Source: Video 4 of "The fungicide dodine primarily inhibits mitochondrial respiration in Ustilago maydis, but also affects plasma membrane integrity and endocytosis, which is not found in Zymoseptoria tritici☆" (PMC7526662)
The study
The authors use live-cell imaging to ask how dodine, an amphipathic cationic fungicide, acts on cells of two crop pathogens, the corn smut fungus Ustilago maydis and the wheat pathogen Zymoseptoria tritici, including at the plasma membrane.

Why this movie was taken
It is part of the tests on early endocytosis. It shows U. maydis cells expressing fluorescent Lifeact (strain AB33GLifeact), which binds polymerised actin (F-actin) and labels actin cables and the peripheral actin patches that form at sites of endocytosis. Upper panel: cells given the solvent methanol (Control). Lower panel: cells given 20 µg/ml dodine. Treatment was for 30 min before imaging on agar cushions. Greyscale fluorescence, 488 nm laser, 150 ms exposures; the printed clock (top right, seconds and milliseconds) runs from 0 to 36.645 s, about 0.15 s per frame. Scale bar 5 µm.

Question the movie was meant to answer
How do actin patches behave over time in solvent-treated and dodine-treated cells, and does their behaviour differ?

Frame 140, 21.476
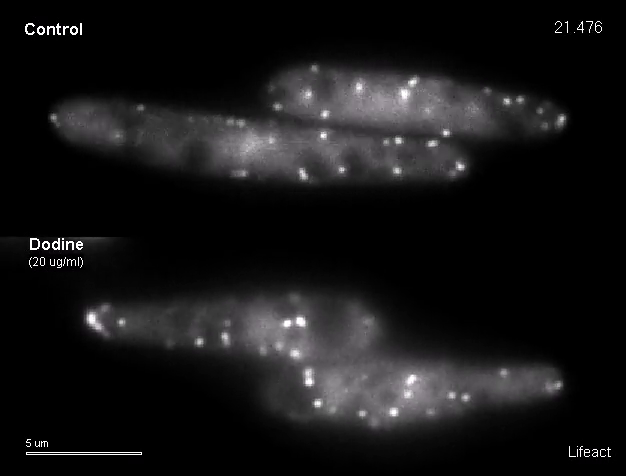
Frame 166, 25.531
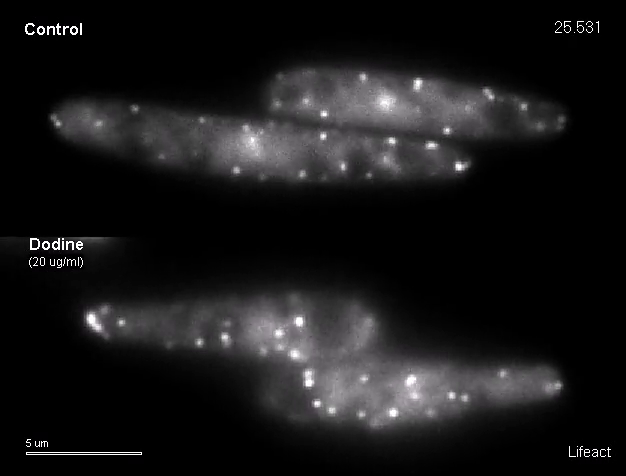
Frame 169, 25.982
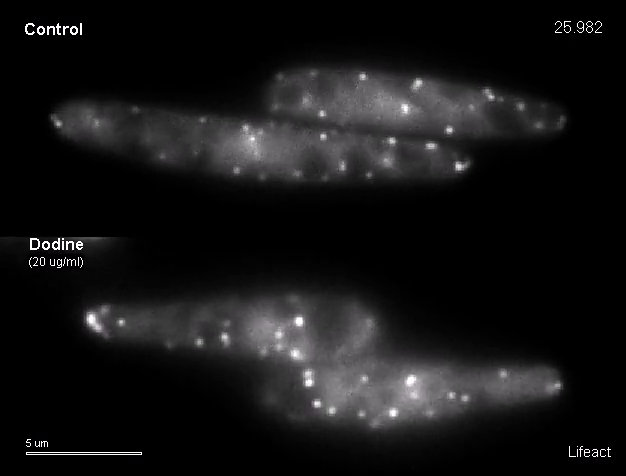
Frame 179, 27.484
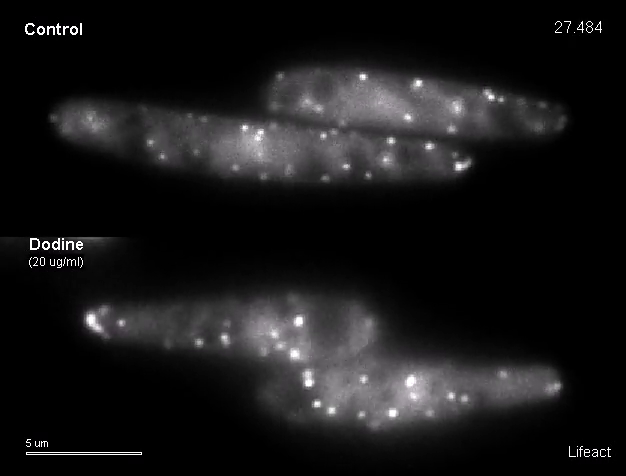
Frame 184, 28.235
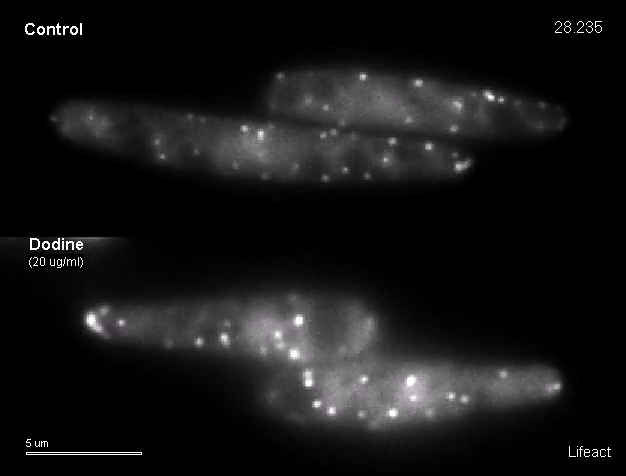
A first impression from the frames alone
A patch held for over 20 s is released, wanders and disappears while its partner stays fixed. Seen: the patch stays beside its partner until about 23 s, moves about half a micrometre toward the group of marginal patches, shuttles for several seconds with varying brightness and is gone by about 31 s. Its partner does not move. Inference: the late motile phase is delayed rather than abolished, and release is abrupt and individual. The back-and-forth movement lacks the directed inward run of controls, as if a freed vesicle were diffusing or tethered without motor transport. Its motile phase of about 8 s is itself long, so actin removal after scission may also be slowed.

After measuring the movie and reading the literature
One stalled actin patch lets go late
In a fungicide-treated smut fungus cell, one actin spot that had been stuck at a fixed site for at least 23 seconds suddenly came loose, wandered and faded much as spots do in untreated cells, while its neighbour stayed put.

Actin patches mark sites where fungal cells pull in membrane. In Ustilago maydis they assemble at a fixed point, then break away, jiggle and fade, which the source paper calls 'random motility'. With dodine the paper says patches stay fixed. One patch here did not.

Two limits come first. No membrane, coat or scission marker exists in these files, so cause is untested, and no other movie shows dodine-treated patches. The claim rests on 1 release among 30 tracks present at the start, in one movie.

Seen: the left member of the bright mid-cell pair stays put until about 23.1 s. It then moves 0.3 µm within half a second, shuttles 0.3-0.8 µm from its site, dims, and is lost at about 30.3 s. Its partner keeps its place within about 0.1 µm. The old site empties (contrast 78 to about zero), and the spot can be followed frame by frame, so it is one object.

The first reader's interpretation is partly right. Release was sudden, and late: by the same detector 0 of 47 control patches waited 22 s or more, though the longest waited 20.5 s. The wandering is not abnormal. By the same detector it lasted 5.5 s, as long as or shorter than 10 of 37 controls, and step size, MSD exponent and straightness lie inside the control spread. Against a wholly normal end, fading was slow (half-time 5.5 s, control median 2.5 s), but 14 controls never reached half before being lost. Slower actin removal is therefore open.

The panel mostly agrees with the paper: 30 of 42 dodine tracks span over 20 s, against 3 of 126 in control. Other exceptions do not repeat the event. One or two spots are already moving at the start, one fades nearly in place, and one shifts but persists. The faded spot and the focal one are small exceptions to the legend's 'nor disassemble'.

Fig. 3E leaves roughly 5% dynamic patches at this dose, so a rare mover is expected; Fig. 3G's legend and Fig. 6 describe a full block. Release after a stall is not described in what I read. Loss of fimbrin gives related results: in budding yeast a third of patches still move over 200 nm; in Aspergillus patches last twice as long and never move.

What is left is one well-traced late release, a new case of leaky arrest. Counting releases per stalled patch in longer recordings, with a scission or membrane marker, would separate rare escape from actin peeling off a failed site.

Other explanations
(1) Actin coat peels off without a vesicle. For: FM4-64 uptake looks abolished and no Fim1 patches are seen at 20 µg/ml in single-example images (Fig. 4B,C). Against: motion resembles control post-scission motion, but Lifeact cannot decide. About 22%. (2) One of the few percent of patches that stay dynamic (Fig. 3E), not a delayed one. For: residue of roughly 5% by eye; the longest control dwell is 20.5 s, so 23 s is not far outside. Against: control median dwell 6.2 s and 0 of 47 at 22 s or more. This overlaps the main explanation. (3) Two unrelated patches or a tracker swap. Against: continuous path; site empties as motion starts. About 3%. (4) Drift, focus or repeated frames. Against: partner stays within about 0.1 µm while it moves 0.8 µm. About 1%. (5) Parked actin-bearing endosome or cable-bound particle: not excluded, about 4%.

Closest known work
Nearest: PMC6834286 (opened): budding yeast without fimbrin Sac6 has lifetimes 33% longer, and 33% of patches (66% in wild type) still move >200 nm. Same: slowed but incomplete block; differs: genetic, population statistics, no long stall followed by a motile phase in the passages read. PMC12422587 (opened, passages): Aspergillus with impaired fimbrin has static patches of 27.6 s with NO motile phase; wild type about 13 s with static then wiggly phase. Same: doubled fixed time; differs: motile phase lost, whereas it occurs here. PMC7526662 (opened): the source; reports arrest with a small dynamic residue. No search returned a dodine paper on release of arrested patches. Left as new: a single traced release after a stall of at least 23 s under dodine.

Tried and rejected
Absence of a directed run as a dodine effect: rejected, controls also wander. Long motile phase: rejected, 10 of 37 controls are as long by the same detector. Slower actin removal: unresolved, half-time at the slow end. Pre-release dimming: cannot be judged, saturated. Narrowing focal-partner distance: may be bias from two saturated spots; not used. Swap, drift, repeats: rejected. Search for more releases: the onset detector flags 4 of 42 dodine tracks: the focal one, two already mobile by 1-2 s, and (412,390), which shifts but persists. Limits: the detector is permissive and control tracks include truncated ones; spots born before the movie make dwells minima in both panels; several dodine tracks are dim or fragments, so 30 is a count of tracks, not exact patches.

